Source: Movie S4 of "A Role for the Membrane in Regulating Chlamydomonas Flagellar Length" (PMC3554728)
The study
The author asks what part the supply of membrane plays in the growth and maintenance of flagella in this green alga. Brefeldin A (BFA), a drug that targets the Golgi, is used to disrupt the secretory pathway, and flagellar length is followed in treated and untreated cells.

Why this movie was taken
It is one of a set of time-lapse recordings in which the same individual cells are followed, instead of sampling fixed cells at random. It has the highest BFA dose of the set, 54 µM; the others have 0, 18 and 36 µM. The cells are pf16, a mutant with paralysed flagella, chosen to minimise flagellar movement and because flagella in the population were uniform in length. Live cells were mounted on a slide in medium with BFA and 2.5% agar and viewed by phase contrast (40× or 63× lens) under low illumination. There is no fluorescent marker. Single panel, one frame per minute for 120 min; no printed clock or scale bar. The delay between adding BFA and the first frame is not stated.

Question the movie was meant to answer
What, if anything, happens to the flagella of individual cells over two hours in this dose of BFA, and in what manner?

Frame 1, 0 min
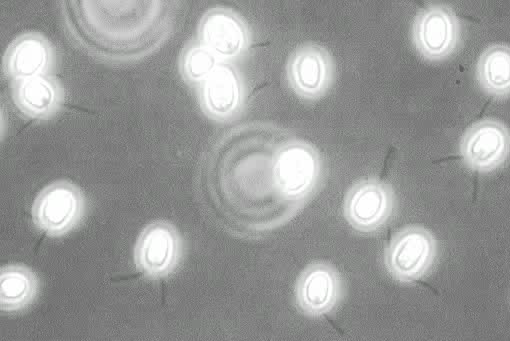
Each Chlamydomonas cell normally carries two flagella at its anterior end, each a microtubule axoneme wrapped in a specialised extension of the plasma membrane. Other work shows that a flagellum of steady length is not static: its tip constantly loses and regains tubulin, and intraflagellar transport (IFT) carries the replacement parts out from the base. Membrane lipids and proteins also turn over, with new material coming at least partly from the Golgi. BFA blocks the Arf activators that Golgi traffic needs, so the experiment asks whether a flagellum can keep its length when that supply is cut. Loss could come as gradual shortening, through disassembly, or as abrupt shedding by severing near the base. The pf16 mutation affects a central-pair protein, so these flagella are paralysed but assembled, and can be followed individually.

At this point many cells still have flagella, extending as thin, straight or gently curved processes. Several cells show a pair splayed apart, as at the lower left-centre cell, and their exposed lengths look broadly similar, somewhat shorter than a cell body. The phase halo hides their bases. Some cells show one flagellum or none; those missing may lie out of focus or already be lost, since BFA exposure before this frame is unknown.

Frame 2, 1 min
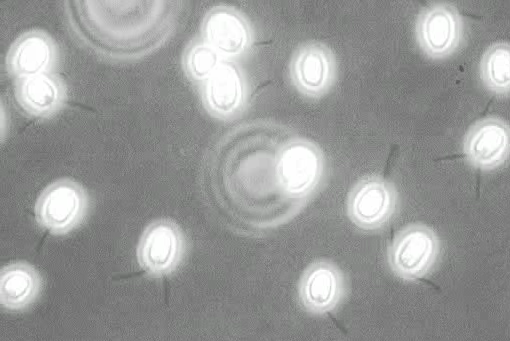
The flagella hold their length over this minute, and no cell that had a visible flagellum loses one. The lower left-centre cell keeps its splayed pair, as does the cell near the right edge, and each flagellum keeps its angle and curve, as expected of paralysed pf16 axonemes on cells held in agar. All the cells shift together by the same small amount, so this is drift of the mount, not motility.

The two possible routes of loss are not tested equally by one minute. Severing takes seconds in other work, so a flagellum shed now would have vanished outright, and none did. Shortening by disassembly typically removes a fraction of a micrometre per minute or less, too little to see here. Tip turnover may therefore still be in balance, or may already have begun to tip towards net loss.

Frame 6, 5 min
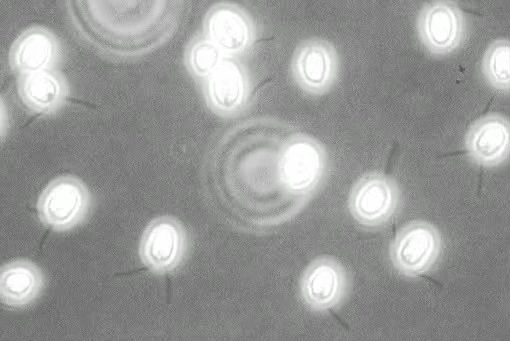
The flagella still hold their length, and none has been shed over these four minutes. The lower left-centre cell and the right-edge cell keep both members of their splayed pairs. The gently curved flagellum of the cell in the lower right is also unchanged. Small differences in tip position follow the shared drift of the mount, and slight changes in sharpness probably reflect focus.

This longer interval limits how fast any loss can be. Taking a cell body as roughly 10 µm, a steady loss of a few tenths of a micrometre per minute should have removed about a micrometre by now, enough to notice. Rapid resorption is therefore unlikely in these cells, but slower disassembly is not excluded. If BFA has already slowed Golgi export, membrane and protein already in the flagella, or in reserve within the cell, is probably sustaining them for now; this movie does not show Golgi traffic directly.

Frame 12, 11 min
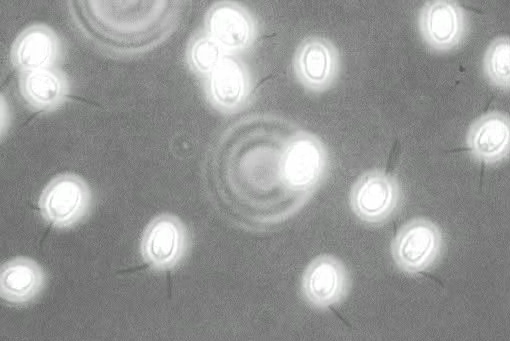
The cells still keep their flagella through these six minutes, with no visible severing. The lower left-centre cell and the right-edge cell keep their splayed pairs, and the two lower-right cells keep their single visible flagella at unchanged length. One or two members of those splayed pairs look slightly shorter at the tip, but the flagellum of the lower cell in the upper-left pair looks slightly longer. Its partner's flagellum has also become clearer, so a small focus change explains these opposite differences better than net growth or loss. It also supports the earlier caution that some "missing" flagella are merely out of focus.

A shared loss of a few tenths of a micrometre per minute should now be conspicuous and is not seen. Tubulin turnover at the tips is therefore probably still close to balanced, with IFT presumably working. Either existing membrane is covering the losses, or BFA has not yet cut the supply enough to matter; stable length alone cannot tell these apart.

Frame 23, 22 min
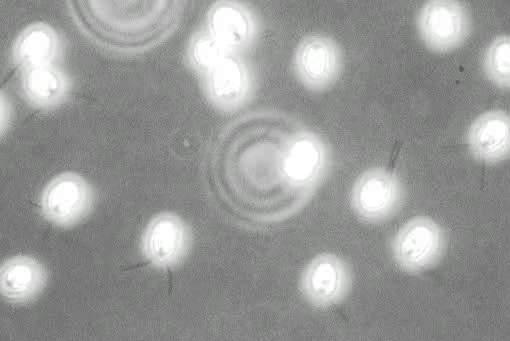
The cells no longer all hold their flagellar length: in at least one, tip loss has probably begun to exceed assembly. Both flagella of the lower left-centre cell draw in from about 17 min at unchanged angles, the left one by about 1 µm by 22 min and its partner by about half that, taking the body as 10 µm long. The centre-right cell's thick process now resolves into two parallel flagella that have barely shortened, and the right-edge cell's lower flagellum and the upper-left pair's right-hand one also change little. The loss is small, so a change of tilt could contribute, but focus is steady from 15 min while the tip moves.

Elsewhere flagella disappear from view: those of the upper-middle cluster and the upper-right cell are gone or nearly so by 15 min, while those of the lower-right cells fade gradually. Simultaneous severing could explain the first group, but cell outlines blur at the same time, other flagella sharpen, and no detached flagella appear, so a focus shift is more likely. These cells cannot be scored until focus returns.

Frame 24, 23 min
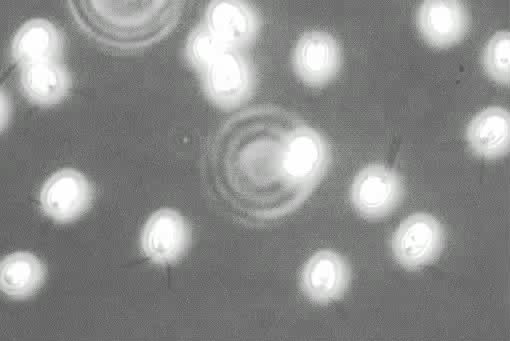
The cells show no detectable flagellar loss over this minute. The lower left-centre cell and the centre-right cell each keep both flagella, at the same angles and about the same exposed lengths. The right-edge cell's pair can only just be traced, and the lower cell of the upper-left pair shows almost nothing of the flagellum on its right side.

Shedding could explain that one disappearance, but flagella fade together across unrelated cells, and the centre-right pair weakens along its whole length instead of retracting from the tip. The whole field is also dimmer in this one frame, so a weak exposure is the likelier cause, and the missing flagellum cannot be scored as lost. One minute is too short to reveal slow resorption, so this step says nothing about whether the retreat begun in the lower left-centre cell continues.

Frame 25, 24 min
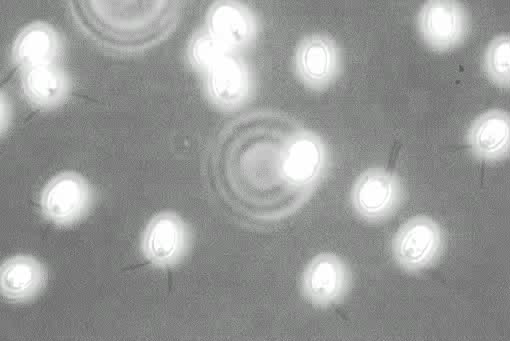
The cells still had the flagella that had faded from view at 23 min, so their loss was only apparent. The lower cell of the upper-left pair again shows the flagellum on its right side at substantial length, along with a second at its lower left. The right-edge cell's pair is distinct once more, and the two lower-right cells each show part of a flagellum. In other work, *Chlamydomonas* regrows flagella at no more than a few tenths of a micrometre per minute, so recovery of several micrometres in one minute must come from the image, and it comes as the field regains its normal brightness.

The centre-right cell keeps both flagella with little shortening so far. The lower left-centre cell's flagella remain a little shorter than at 15 min, which fits an early, uneven start of net tip loss. The upper-middle cluster and upper-right cell still show none. Shedding there remains possible, since their disappearance at about 15 min came with a focus change that has not reversed.

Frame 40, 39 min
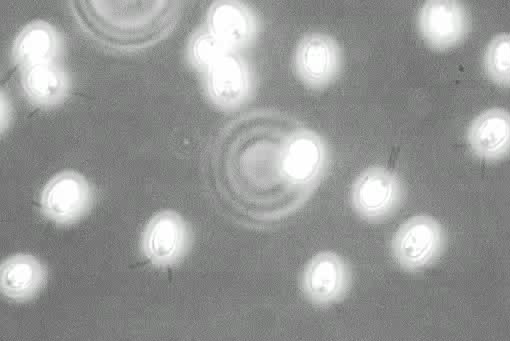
The flagella are now shortening in most of the cells that can be scored, so the tip loss first seen in the lower left-centre cell has become widespread. Both flagella of that cell retract step by step towards the body at unchanged angles, each losing roughly 2 µm if the body is about 10 µm long. The centre-right pair shortens together, mostly after about 30 min, and the right-edge cell's lower flagellum starts at about 33 min; the upper-left pair's right-hand flagellum is the latest, reaching less far only towards 39 min. The average is roughly 0.1–0.15 µm per minute. Progressive tip retreat in differently oriented cells, with steady focus, favours resorption.

Because the remaining flagella stay attached, these losses are not shedding. Axonemal tubulin is probably leaving the tips faster than IFT replaces it, with membrane removed alongside. Depleted Golgi-derived membrane or protein could cause this, as could a general stress response; this movie alone cannot distinguish them. One lower-right cell's straight flagellum dwindles to a faint short stub by 39 min, while its neighbour's curved one is barely traceable.

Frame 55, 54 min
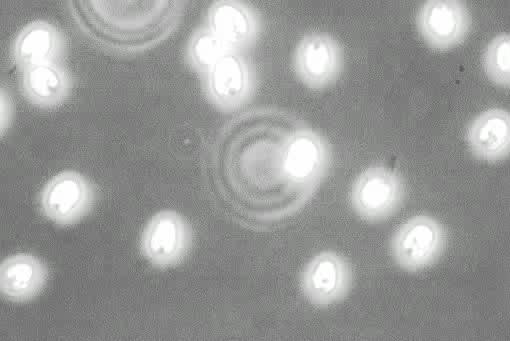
The flagella keep resorbing, but the two on one cell do not always shorten together. The centre-right pair does, retreating by about 2.5 µm, or 0.15–0.2 µm per minute, somewhat faster than before. In the lower left-centre cell the flagellum pointing away from its posterior end loses about 2 µm at a similar pace, while its left partner loses only about half a micrometre up to 52 min. The right-edge cell's lower flagellum and the upper-left pair's flagella also retreat by a few micrometres, leaving a short, clear piece on the upper cell of that pair. At 54 min the flagella of the lower left-centre and right-edge cells abruptly turn faint as focus changes, so that step should not be scored as loss.

Progressive retreat without detached flagella argues against severing. Parallel shortening in the centre-right cell suggests a cell-wide cause, probably reduced delivery to the tips or active disassembly, but the lower left-centre cell shows that individual flagella can respond differently. The cell bodies stay intact and phase-bright, so gross lysis is not the explanation. Without the untreated cells here, BFA's specific role remains inferred.

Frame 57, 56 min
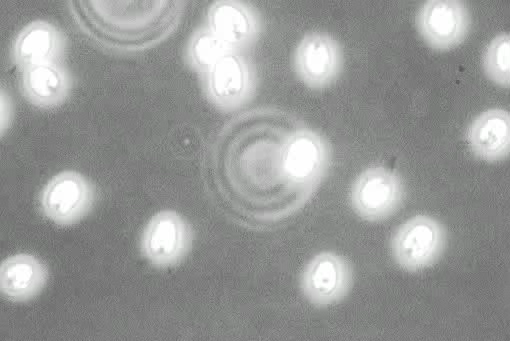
The remaining flagella persist as short stubs, with no measurable further loss in these two minutes. The centre-right cell's pair still projects just beyond its halo at about the same length and angle, and the upper-left pair keeps its remnant. At 0.15–0.2 µm per minute, resorption would remove only 0.3–0.4 µm in this time, too little to see here, so this does not show that shortening has stopped. The stubs' continued attachment again gives no sign of severing.

The lower left-centre cell keeps a small dark tip below its halo and a faint trace on its left, and the right-edge cell keeps a faint trace on its left. Their flagella have therefore probably only blurred since 54 min and were not shed. The marks are too weak to measure, so complete resorption in those cells should not yet be scored.

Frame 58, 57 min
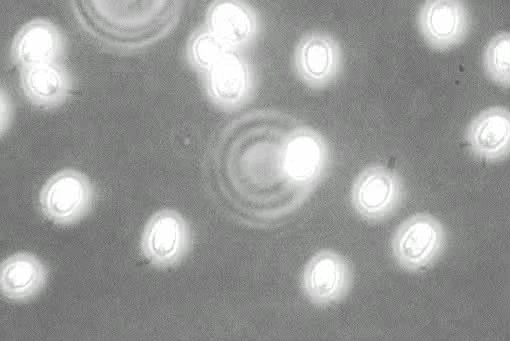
The cells whose flagella had blurred at 54 min still carry short ones, so resorption there is partial. Flagella project again from both sites on the lower left-centre cell and on the right-edge cell, at about the angles they held before, and the lower cell of the upper-left pair shows its right-hand flagellum again. The lower-right cell that once had a curved flagellum also shows a short dark tip at its halo. Cell outlines sharpen in the same minute, and regrowth could add only a few tenths of a micrometre, so returning focus explains the reappearance.

The centre-right pair, visible throughout, has not measurably changed and again resolves into two stubs. The recovered flagella are much shorter than at 24 min despite the better focus, which supports real shortening with the flagella retained. That fits gradual tip disassembly, probably outpacing IFT-supplied assembly, better than severing. The upper-middle cells sharpen too but show no flagellum; if they lost length like the others, only a stub within the halo would be left, though shedding while out of focus cannot be excluded.

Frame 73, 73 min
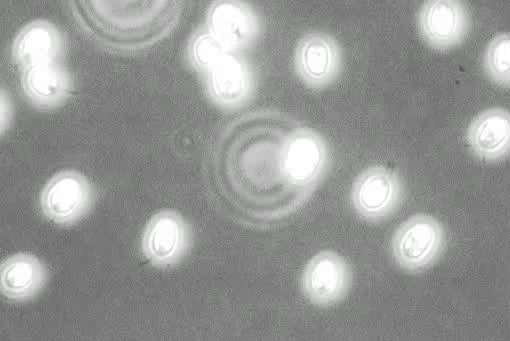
Resorption continues in every cell that can be followed, but more slowly than before. The centre-right pair draws in steadily by about 1 µm since 57 min, to two dark tips just beyond the halo, and the right-edge cell's two flagella retreat by about the same amount. The upper-left pair's right-hand flagellum and the lower left-centre cell's left stub lose somewhat less, roughly 0.5–0.8 µm each, while the latter cell's other stub becomes hard to trace by about 70 min.

Net loss is therefore about 0.05–0.1 µm per minute, at most half the pace at 39–54 min. A slight softening of focus from 69 min may account for some of the late fading, but the tips retreat before it. No detached flagella appear, so tip disassembly still explains the losses better than severing. Resorption may slow as flagella shorten, because in other work more IFT enters a shorter flagellum while disassembly at the tip is independent of length (PMC7017341); differences in membrane or protein reserves could explain why cells differ.

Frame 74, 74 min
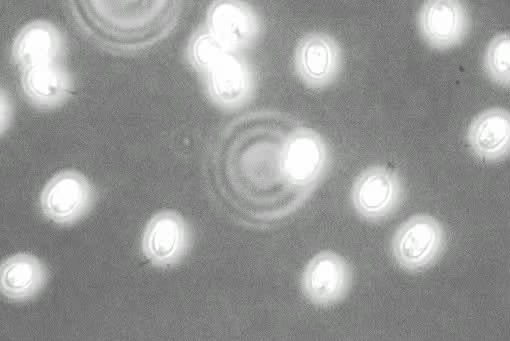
The cells lose no measurable flagellar length over this minute, and none sheds a flagellum. The lower left-centre cell keeps its left stub, the upper-left pair keeps its right-hand flagellum, the right-edge cell shows a tip at both flagellar sites, and the centre-right cell keeps its short projections just beyond the halo. At a net loss below 0.1 µm per minute, tip disassembly would be undetectable here, so this neither shows that resorption has stopped nor adds to the evidence for it. Severing could have removed a whole stub within this time, and its absence again fits gradual resorption better.

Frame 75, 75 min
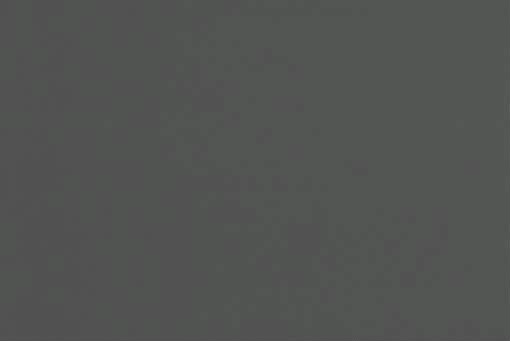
The cells' flagella cannot be scored at this minute, because the frame holds no image of any cell. Every cell body disappears at once, along with the phase halos and the rings of the out-of-focus cells, leaving a dim, even field. Lysis or detachment would not remove all the cells together within a minute without leaving walls, debris or displaced bodies, so this is almost certainly a lost exposure, probably an interruption of the light. It is not a response to BFA.

The 74 min state therefore stands as the last evidence: short flagella still attached to several cells, with resorption incomplete. If tip disassembly continues at under 0.1 µm per minute, the missing minute hides almost no shortening. An abrupt shedding could fall within it unseen, so stubs still attached when the cells reappear would argue against that, while missing ones would first need checking for a focus change.

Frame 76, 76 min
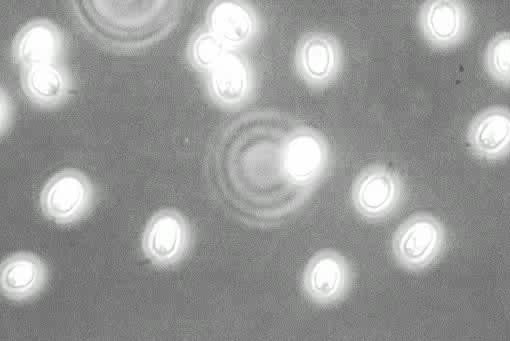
The cells come through the missing minute intact and still carrying short flagella, so no mass shedding happened within it. All the bodies reappear in place, phase-bright and with their outlines unbroken, which confirms that the blank at 75 min was a lost exposure rather than a response to BFA. Stubs still project from the lower left-centre cell on its left side, from the lower cell of the upper-left pair on its right, and from the centre-right cell just beyond its halo. The right-edge cell keeps a dark tip on its left, while its lower one is now hard to trace, perhaps because so little of it cleared the halo.

None of the clear stubs is measurably shorter than at 74 min. That is expected, since tip disassembly at under 0.1 µm per minute would remove less than 0.2 µm, so whether resorption is continuing cannot be judged here. Attached stubs and no detached flagella again favour slow, incomplete resorption over severing, at least in the cells that can be scored.

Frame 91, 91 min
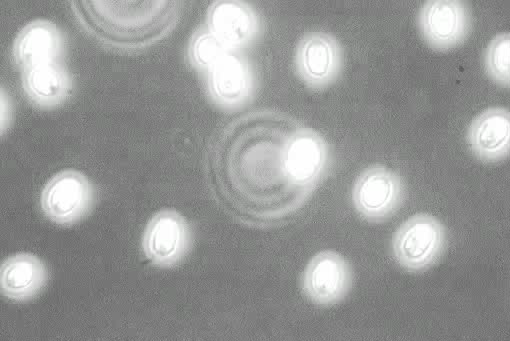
The cells keep resorbing their flagella slowly, and still unevenly. The upper-left pair's right-hand flagellum draws in fastest, thinning to a small dark tip near the halo by 91 min. That is roughly 1 µm in 15 minutes, again below 0.1 µm per minute. The lower left-centre cell's left stub and the centre-right cell's projections each lose only about half a micrometre. The centre-right and right-edge tips remain visible through 89 min and turn faint at 91 min in one step, as the whole image softens, so complete resorption should not yet be scored.

These unequal losses argue against one synchronous event. Tip disassembly probably still slightly exceeds IFT-supported assembly, with the balance differing between cells and perhaps between flagella. No detached flagella appear and the bodies stay intact, so neither severing nor gross lysis is indicated. Whether membrane shortage sets this pace remains an inference.

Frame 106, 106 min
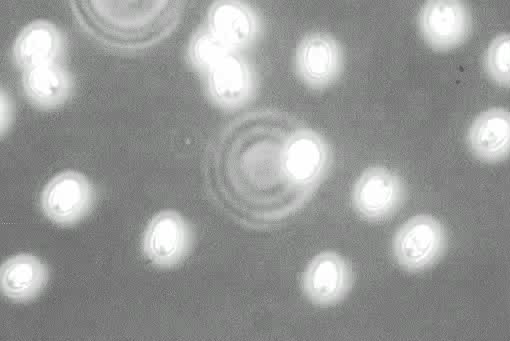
The last flagella that could be followed continue to shorten, and by 106 min almost none projects clearly beyond a halo. The losses are staggered: the upper-left pair's right-hand tip persists until about 96 min and is no more than a faint mark by 101 min. The centre-right cell's small tip is visible again at 93–97 min, so its near-absence at 91 min was not complete resorption, and it then fades by about 103 min. The lower left-centre cell's left stub, the most persistent, remains distinct through 103 min and is a small spot at its halo by 106 min, about half a micrometre shorter.

That last step coincides with a softening of several cell outlines, so it may be exaggerated, and short stubs may remain hidden. The earlier, staggered fading fits slow tip disassembly outpacing IFT-supported assembly, each flagellum disappearing when its remaining length runs out. No detached flagella appear, and the bodies stay intact, so neither shedding nor gross lysis is indicated. A BFA-induced membrane shortage remains a plausible but untested cause.

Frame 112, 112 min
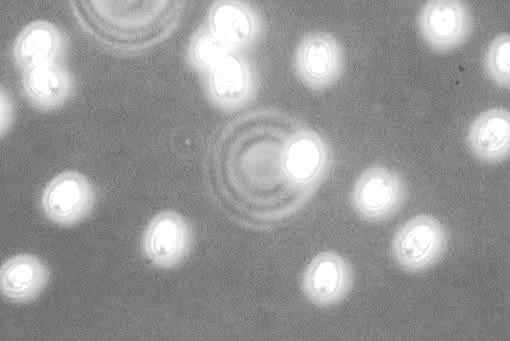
The cells stay in their nearly flagella-less state over these six minutes, with no measurable further loss and no regrowth. The lower left-centre cell keeps its small dark spot at the lower left of its halo in every frame. This is probably the attached tip of its last stub, so resorption there is still incomplete. The spot does not regain its 103 min length, which leaves open how much of that drop was real and how much was focus. The other cells show no flagellum that can be traced reliably, although short stubs could lie within their halos.

At under 0.1 µm per minute, tip disassembly would remove only about half a micrometre, too little to measure here. The absence of regrowth says more: in other work, *Chlamydomonas* replacing lost flagella can add 1–2 µm in six minutes, which should clear the halo. Assembly therefore remains suppressed or outbalanced, although the bodies stay intact. That fits a lasting BFA effect, but does not identify membrane shortage as its cause.

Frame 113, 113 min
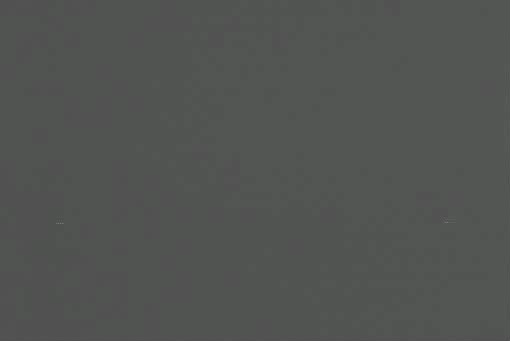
The cells cannot be scored at this minute, because no cell body, halo or out-of-focus ring is recorded, only a dim, even field. The same happened at 75 min, when every cell was back in place a minute later, so this is almost certainly another lost exposure and not lysis or a response to BFA.

The 112 min state therefore stands as the last evidence: intact bodies, almost no flagellum projecting beyond a halo, and probably one short tip still attached to the lower left-centre cell. At under 0.1 µm per minute, tip disassembly would remove too little in the missing minute to matter. Severing could pass unseen, but with so little flagellum left to follow, only that last tip could test for it, and its absence on return could equally mean a focus change.

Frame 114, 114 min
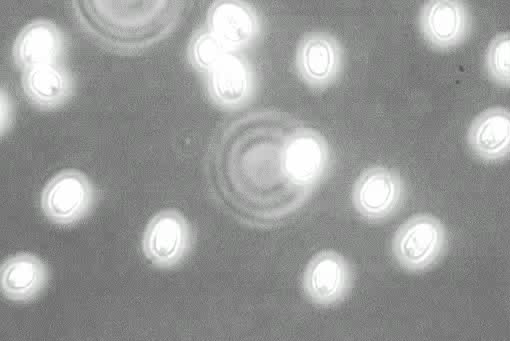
The cells come through the second missing minute intact and in place, which confirms that the 113 min blank was another lost exposure and not lysis. Their bodies are again phase-bright with unbroken outlines. The lower left-centre cell still shows a small dark spot at the lower left of its halo, where its left stub had been. If this is that stub's tip, as seems likely, it was not severed during the gap, and resorption there remains incomplete.

No other cell has a flagellum that can be traced beyond its halo, so none shows regrowth, though hidden stubs remain possible. One minute is too short to tell whether tip disassembly is still going on or has stopped at a short length. The persistence of nearly bald but structurally intact cells fits a continuing block or imbalance in flagellar assembly, probably caused by BFA. It does not show whether membrane supply is the limiting step, and intact outlines alone do not prove that the cells are healthy.

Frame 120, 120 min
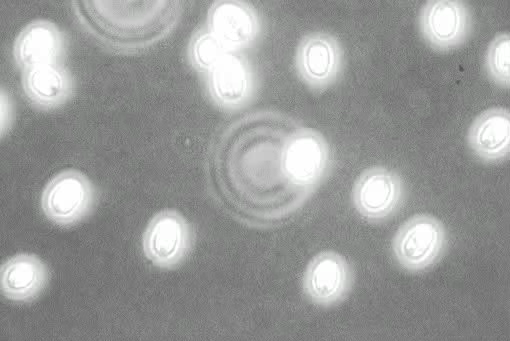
The cells end the recording almost without visible flagella, and these last six minutes add no measurable loss, shedding or regrowth. The lower left-centre cell keeps the small dark spot at its halo in every frame, so a stub tip probably remains attached there. The other cells show no flagellum that can be traced, although their outlines are now about as sharp as at 76–89 min, when stubs on the centre-right, right-edge and upper-left cells could still be seen; those stubs have therefore really shortened to within the halos. The bodies remain phase-bright and unbroken.

Across the two hours, flagella first held their length, then shortened gradually, starting at about 17 min in one cell and between about 25 and 39 min in the others. Staggered retreat towards the body, without visible detached flagella, fits resorption, with tip disassembly outpacing IFT-supported assembly; cells lost to focus early on cannot be assigned. The study's untreated pf16 cells, followed the same way, keep their flagella for 120 min, so mounting or illumination alone does not explain the loss and BFA probably drives it. Starvation of Golgi-derived membrane or protein is the likely route, but a general stress caused by the drug is not excluded.

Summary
A *Chlamydomonas* flagellum keeps its length only while assembly at its tip, supplied by IFT, matches continual disassembly. Its membrane also turns over, partly through Golgi supply, the step BFA is used to disrupt. In this movie, paralysed pf16 cells held their scorable flagella at steady length for about 15 min. The lower left-centre cell's flagella then began to draw in from about 17 min, and those of the centre-right, right-edge and upper-left cells followed between about 25 and 39 min. Taking the body as about 10 µm long, loss ran at 0.1–0.2 µm per minute until about 54 min, leaving stubs at unchanged angles by 57 min. It then slowed to below 0.1 µm per minute, and the stubs dwindled at different times. By 106 min almost none cleared a halo, and to 120 min there was no regrowth. Cell bodies stayed intact throughout. Disappearances at 15 and 54 min were mostly focus changes, that at 23 min was one dim exposure, and the 75 and 113 min blanks were lost exposures.

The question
Flagella shorten gradually, after a lag that differs between cells, by resorption into the cell and not by shedding. The movie shows this clearly for the few cells whose flagella stay traceable: compare 14 min (long), 39 min (shorter), 57 min (short, still attached), 91 min (fewer and smaller) and 120 min (almost none). Staggered retreat without detached flagella argues against severing. For the whole field the answer is partial: the upper-middle cluster and upper-right cell lost visible flagella during a focus change and never showed them again, and halos hide the bases, so complete loss cannot be scored. The other recordings of the set support BFA as the cause: untreated pf16 cells keep their flagella for 120 min, with only small apparent changes, while cells in 18 and 36 µM lose theirs by similar gradual retreat. None of the movies shows membrane supply itself, so membrane shortage remains an inference. Other authors citing this study link the shortening to collapse of the Golgi (PMC6541019).

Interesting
First, flagella kept their length for some 15 to 35 min, depending on the cell, before shortening. Cells may draw on stored membrane or protein, or BFA may act slowly. I am fairly sure of the lag after recording began; flagella in 18 µM show one of similar length, but the unstated pre-exposure makes its full length unknown. Imaging from the moment of BFA addition, with a Golgi marker and varied doses, would test this.

Second, flagella on one cell can differ. In the lower left-centre cell the left flagellum lost only about 0.5 µm between 39 and 52 min while its partner lost about 2 µm, and it outlasted the partner by more than 30 min. The centre-right pair, by contrast, shortened together. This might reflect mother–daughter basal-body differences. Confidence is moderate for the difference and low for its cause, because tilt could mimic part of it. Focal stacks with basal-body age marked would test it.

Third, shortening slowed after about 57 min: the centre-right pair went from about 0.2 to 0.08 and then 0.03 µm per minute. In other work more IFT enters a shorter flagellum while tip disassembly is independent of length (PMC7017341), so net loss would be expected to slow. Confidence is moderate for the slowing, low for the mechanism, since the halo hides the base. Total-length measurements with tagged IFT and membrane proteins would test it.

